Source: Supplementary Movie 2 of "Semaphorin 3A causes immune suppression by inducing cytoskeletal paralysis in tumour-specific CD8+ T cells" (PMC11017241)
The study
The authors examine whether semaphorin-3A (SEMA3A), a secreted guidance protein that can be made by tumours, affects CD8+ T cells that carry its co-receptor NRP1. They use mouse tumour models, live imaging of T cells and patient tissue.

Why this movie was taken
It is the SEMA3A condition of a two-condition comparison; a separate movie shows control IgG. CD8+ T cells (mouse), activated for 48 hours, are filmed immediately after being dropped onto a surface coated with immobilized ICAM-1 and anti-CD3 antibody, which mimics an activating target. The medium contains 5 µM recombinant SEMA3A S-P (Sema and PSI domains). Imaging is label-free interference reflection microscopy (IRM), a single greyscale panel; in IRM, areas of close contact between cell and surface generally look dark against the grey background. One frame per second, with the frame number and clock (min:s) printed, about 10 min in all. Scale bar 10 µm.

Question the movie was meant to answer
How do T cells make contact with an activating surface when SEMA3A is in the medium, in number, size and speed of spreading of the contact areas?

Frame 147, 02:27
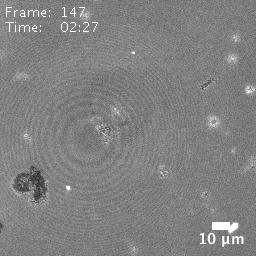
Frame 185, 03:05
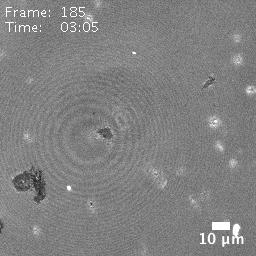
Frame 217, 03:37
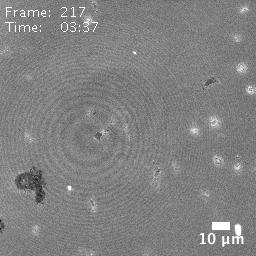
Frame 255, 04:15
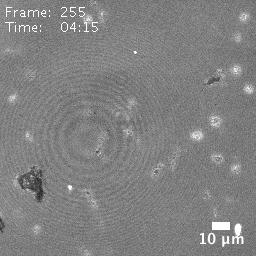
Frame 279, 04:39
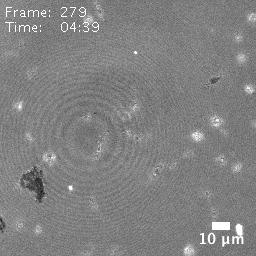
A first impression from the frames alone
A second contact mode: long cells touch through a moving row of separate points instead of forming a disc. Seen: several patches stretch to about 15-20 µm or more and carry rows of small dark or granular points that never fuse. Examples are near 02:51, 06:45-07:08, 08:16 and 09:41-09:59. The last row, below the midway and lower-right cells, is about 20 µm or longer. These rows change shape and place within tens of seconds, while the few compact dark contacts stay put. Established: lymphocytes crawling on ICAM-1 can use many small discrete LFA-1 contacts, and T cells can engage antigen in a motile (kinapse) mode as well as a stable synapse mode. Inference: cells in SEMA3A may not simply fail to adhere. Some may stay in a crawling contact mode despite anti-CD3, so that stop signalling, and not adhesion itself, is what is weak.

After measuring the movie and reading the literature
Long, restless T cells that barely travel
In one movie with SEMA3A, some T cells look like long beaded streaks that change shape in seconds but hardly travel, so they look more like loosely held cells than crawling ones, although very faint touch points could have been missed.

What speaks against certainty comes first. My test finds a row of touch points only if they are strong: planted points 60 grey levels deep are recovered, those of 30 or less are not. Averaging nine frames did not help, since a planted streak without points scored like the real ones. A row of faint contacts therefore cannot be excluded. No membrane, integrin, actin or calcium label exists here, and there is one field per condition.

The first reader saw long, beaded T cells in SEMA3A and proposed a second, crawling contact mode. The shapes are real: 22 of 85 tracked footprints were elongated in SEMA3A and 13 of 128 in IgG, counting track fragments, with merged and edge objects in both. The rapid change is also real: in 7 of 7 streak windows, from about four objects, the pattern largely faded within 10 s, while 3 hand-picked IgG blobs kept theirs.

The crawling mode is not supported. None of the 7 windows held more than three strong lasting points at once. In a sample not chosen for brightness, 86% of elongated footprints were brighter than background, unlike tight contact. All 22 elongated tracks moved less than 10 µm, at a median of 2.6 µm per minute. The authors' bilayer data show less asymmetric synapses with SEMA3A, the opposite of what a kinapse would give.

I favour, at about 60%, weakly held cells that hover and sway near the surface. One cell shows a route into this state: its contact grew to 28.7 µm², disappeared in 35 s, and became a bright streak. Of five isolated SEMA3A contacts, one vanished and two more lost over half their area. I claim no matching rate for IgG, because automatic tracks there end at merges that I did not all check. Shared flow is unlikely for the one pair tested: its orientation correlation of 0.50 fell to -0.09 after detrending. Membrane height, myosin and SEMA3A as cause are inferred.

The paper already covers most of this. Fig. 4a prints the end of this movie, beaded row included, and draws a contact that shrinks. Fig. 5h shows shrinkage after SEMA3A relieved by blebbistatin. Short-lived, laterally fixed touch points before spreading are known (PMC4361759).

What remains is modest: barely attached cells look restless, although the authors describe spread cells as paralysed. Whether that motion is active or passive is untested.

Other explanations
Shares are exclusive and sum to 100% with the main reading.
(a) First reader's crawling (kinapse-like) mode on many discrete contacts with weak stop signal: about 8%. For: long, changing outlines; faint points not excluded. Against: little travel in 22 of 22 tracks; the paper measures less motility and less polarity on ICAM-1/CXCL12 and LESS synapse asymmetry with SEMA3A (Supplementary Fig. 5d), opposite to a kinapse. Required tests not possible here: LFA-1, actin, calcium, ICAM-1 alone.
(b) Ordinary microvillus probing, prolonged: about 17%. For: published transient spots. Against: does not by itself give 15-20 µm length; resolution too low to test.
(c) Neighbouring cells or debris merged into one streak: about 12%. For: adjacent objects near 06:45 and in the last row. No bright-field to test.
(d) Shared fluid flow: about 3%. The raw orientation correlation of two cells (0.49-0.50) vanishes after removing the trend (-0.09) and in differences (-0.06). This is one pair only; independent passive swaying belongs to the main reading.
(e) Rings or noise: under 1%; blank ring areas gave no lasting point.

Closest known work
Nearest opened: PMC11017241 (source): weak adhesion and contact shrinkage with SEMA3A. Left over: the unremarked long, bright, restless footprints.
PMC4361759 (opened, passages): transient touch spots of about 0.4 µm, under 1 s to a minute or more, with minimal lateral motion before spreading. Same: short-lived points, little travel. Differs: TIRF, no semaphorin, no elongation in the passages read.
PMC5775504 (opened, passages): synapse versus motile kinapse on ICAM-1 plus anti-CD3, classed by positional stability; our cells were not classed with that method.
PMC7922487 (opened, passages): 1 Hz IRM of cells dropped on pMHC surfaces; same assay type, no elongated class in the passages read.
PMC2994845 (opened, passages): elongated T cells when LFA-1 adhesion turnover is blocked; similar shape, other cause.
PMC6659631 (abstract only): SEMA3A-NRP1 inhibits CTL migration.

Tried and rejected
Absolute-darkness tracking: missed a planted row. Faint-point test with 9-frame averages: does not discriminate. Local-contrast test: valid only for strong points. 'None of 16 IgG contacts vanished': withdrawn as stated because that list left out short tracks. Rerun with short tracks: 9 SEMA3A and 26 IgG tracks of peak at least 5 µm²; 8 IgG tracks were flagged as ending early and 2 as halved, at peaks of 6-7 µm². I checked two of the early-ending ones by eye and both were cells still spreading; others sit at positions of neighbouring tracks and may be merges, not all checked. So no IgG loss rate is claimed. Shared flow: not supported after detrending. Two of five contact-depth windows in a check were misplaced and are not used. Repeated frames: none.

